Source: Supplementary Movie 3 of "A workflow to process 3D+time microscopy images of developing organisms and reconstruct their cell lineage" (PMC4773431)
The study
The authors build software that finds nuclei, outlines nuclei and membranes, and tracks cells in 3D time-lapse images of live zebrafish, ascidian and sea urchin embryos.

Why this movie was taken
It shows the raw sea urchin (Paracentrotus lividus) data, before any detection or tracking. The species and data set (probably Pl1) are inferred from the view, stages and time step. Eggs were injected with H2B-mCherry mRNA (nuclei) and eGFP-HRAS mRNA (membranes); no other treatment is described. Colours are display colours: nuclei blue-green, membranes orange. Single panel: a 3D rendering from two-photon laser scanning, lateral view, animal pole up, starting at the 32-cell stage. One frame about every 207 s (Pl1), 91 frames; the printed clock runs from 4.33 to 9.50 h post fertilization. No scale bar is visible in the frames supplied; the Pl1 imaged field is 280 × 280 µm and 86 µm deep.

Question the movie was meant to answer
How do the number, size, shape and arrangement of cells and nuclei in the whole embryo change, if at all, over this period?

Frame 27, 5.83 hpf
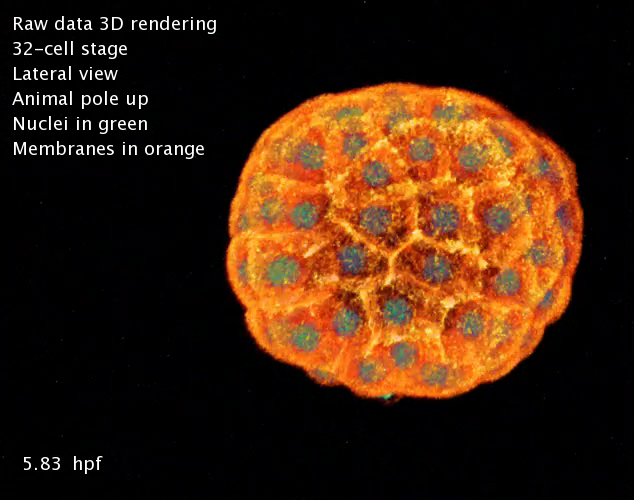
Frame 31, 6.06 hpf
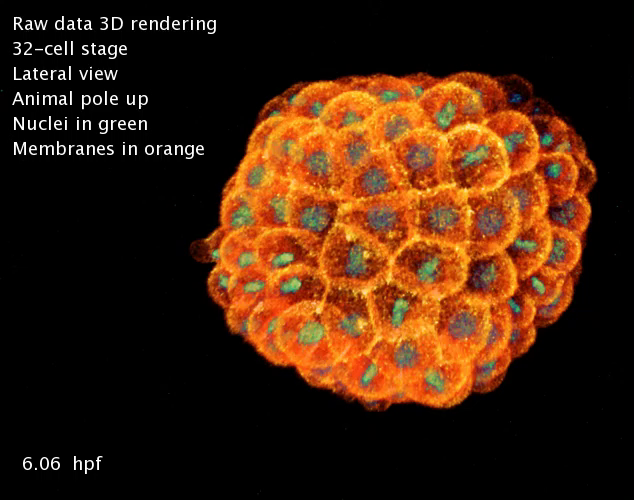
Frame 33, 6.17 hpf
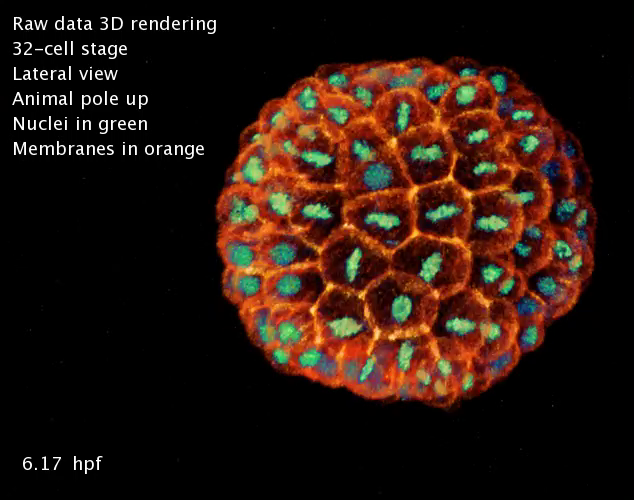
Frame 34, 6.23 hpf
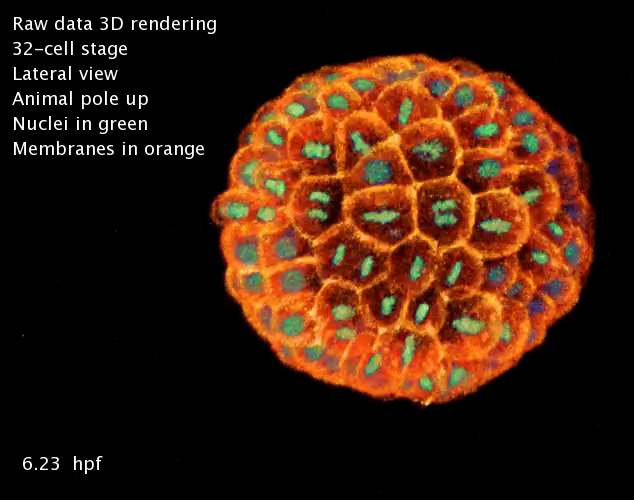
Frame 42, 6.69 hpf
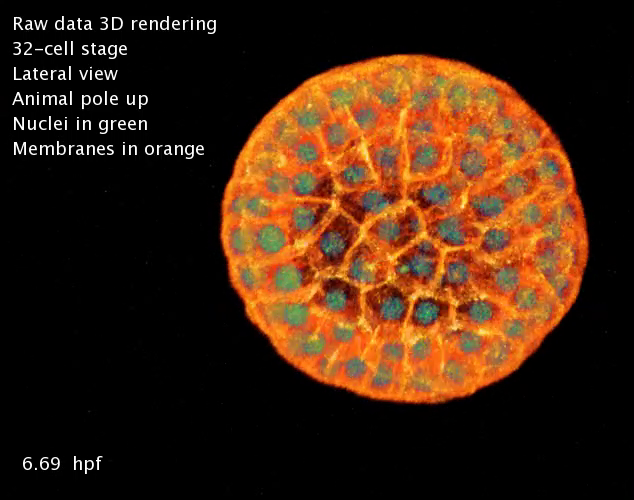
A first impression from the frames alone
One division creates two tiers: cousins at the same level match each other better than sisters do. Seen: both lower (vegetal-side) daughters condense H2B at 6.06 hpf while both upper daughters keep diffuse nuclei. At 6.17 both lower cells hold upright plates and both upper cells hold flat ones. The lead of one to two time steps persists into anaphase. Inference: timing and spindle axis follow animal-vegetal position, or unequal inheritance along that axis, more than sisterhood. Independent random drift would give the same sign in both lineages only by chance. Only two sister pairs support this, and cell volume could differ between tiers.

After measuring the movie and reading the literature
Lower cells lead in only two of four pairs
In the middle of one sea-urchin embryo two lower sister cells enter division slightly before their upper sisters and divide sideways while the upper ones divide up-down, but in the next two sister pairs above it is the upper sister that goes first, so being lower does not set the order.

The decisive tests, tracked 3D axes and volumes in several embryos, could not be run; what follows is projected data from one embryo.

The scene described is real. Two side-by-side cells in the middle of the view divide along the animal-vegetal axis at frame 21, each leaving an upper and a lower daughter. One cycle later, at 6.06 hpf, the lower right nucleus is clearly condensed and the lower left is starting, while both upper nuclei are diffuse. At 6.17 hpf the lower plates stand 14-28 degrees from vertical and the upper ones 73-81. The paper's labels make all four mesomere descendants just above the Veg1 border. The lead is overstated: by anaphase it is nought frames on the right and one on the left.

Being lower does not set the order. Two more animal-vegetal sister pairs lie directly above, and their births are visible. In one the upper sister is in anaphase at frame 35, the lower at 39. In the other the upper sister condenses about one frame earlier. The score is two pairs each way, which meets the first reader's refutation condition, though four pairs is few.

Do cousins match better than sisters? At anaphase it is a tie in both quartets. For axis, cousins match better in the central quartet (19 and 13 degrees against 43 and 75) but tie in the upper one. At condensation cousins match better in both quartets, and the row containing the two upper cells agrees in plate direction. So some local order exists and I do not exclude it.

The cause is untested. Ordinary drift in cycle length plus local cell shape is the simplest account. The cell's projected long axis predicts the division axis within 10 degrees in four of six cells; one nearly round cell is 31 off and the upper left cell, 58 off, is a clear exception. Projected area has opposite ratios in the two central pairs, so it does not explain the lead.

The source paper plots cycle lengths and populations for this embryo, not tiers. Its companion study of five embryos found weak sister correlations and saw no need for a mitotic gradient (PMC5133568); the passages read do not measure axis.

What remains as a lead is a mirror pattern, with outer sisters of the mesomere band entering mitosis first: four of four pairs at condensation, two of four at anaphase, noticed after the fact.

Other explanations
1. Lower position or unequal inheritance advances the lower daughter (first reader). For: 2 of 4 pairs, the shared axes in the central quartet, cousins closer at condensation in 2 of 2 quartets. Against: 2 of 4 pairs reverse; anaphase timing is a tie in 2 of 2 quartets; axes tie in the upper quartet. About 0.1.

2. Mirror pattern about the middle of the mesomere band: the outer sister (c0, c4, LL, LR) goes first and sideways, the inner (c3, c8, UL, UR) later and animal-vegetal. For: timing at condensation 4 of 4, axis 3 of 4 pairs. Against: found after looking; at anaphase only 2 of 4 pairs show a whole-frame lead; c4 and c8 divide along nearly the same axis (1 degree apart). About 0.2.

3. Cell size. Projected area at frame 25 gives LL/UL 0.90, LR/UR 1.23, opposite signs for the same lead; nuclear area 650-684 px in all four. True volume untested. About 0.05.

4. Display or depth artefact. Brightness changes between frames, but the comparison is within a frame among adjacent cells, and shape changes too. About 0.03.

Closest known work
PMC5133568 (passages read), nearest. Same: laboratory, species, stains, labels; five tracked embryos; sister and mother/daughter tests on division time, cycle length, volume and surface. It found weak correlations (R2 above 0.6 in 20 of 198 pairs) and argued no mitotic gradient is needed. Its model draws division angle at random within the tissue plane. Left over: in the passages read it does not compare upper with lower sisters or same-tier cousins, and does not measure division axis. The structured axes in the central quartet are the only part here that it does not cover.

PMC5319837 (passages read): ascidian; spindles follow the long apical axis. Same idea for axis; different species and an invariant lineage. It cites Pierre et al. 2016 for sea-urchin cleavage geometry; that paper was not found or opened.

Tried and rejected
- 'Lower leads': 2 of 4 for, 2 of 4 against.
- 'Cousins match better than sisters': tie at anaphase in 2 of 2 quartets; holds at condensation in 2 of 2; axis holds in 1 of 2 and ties in the other.
- Projected area as cause: sign inconsistent. Watershed outlines are good for central cells, poor at the edge.
- The first segmentation picked up bright membrane; a blue condition was added and overlays checked. Wrong peripheral tracks were not used.
- The first anaphase-axis run had misplaced points for UL, c0, c3 and c4 (low plate scores); corrected in a check, and only those values are used.
- Replicate embryo Pl2: no movie of it identified.

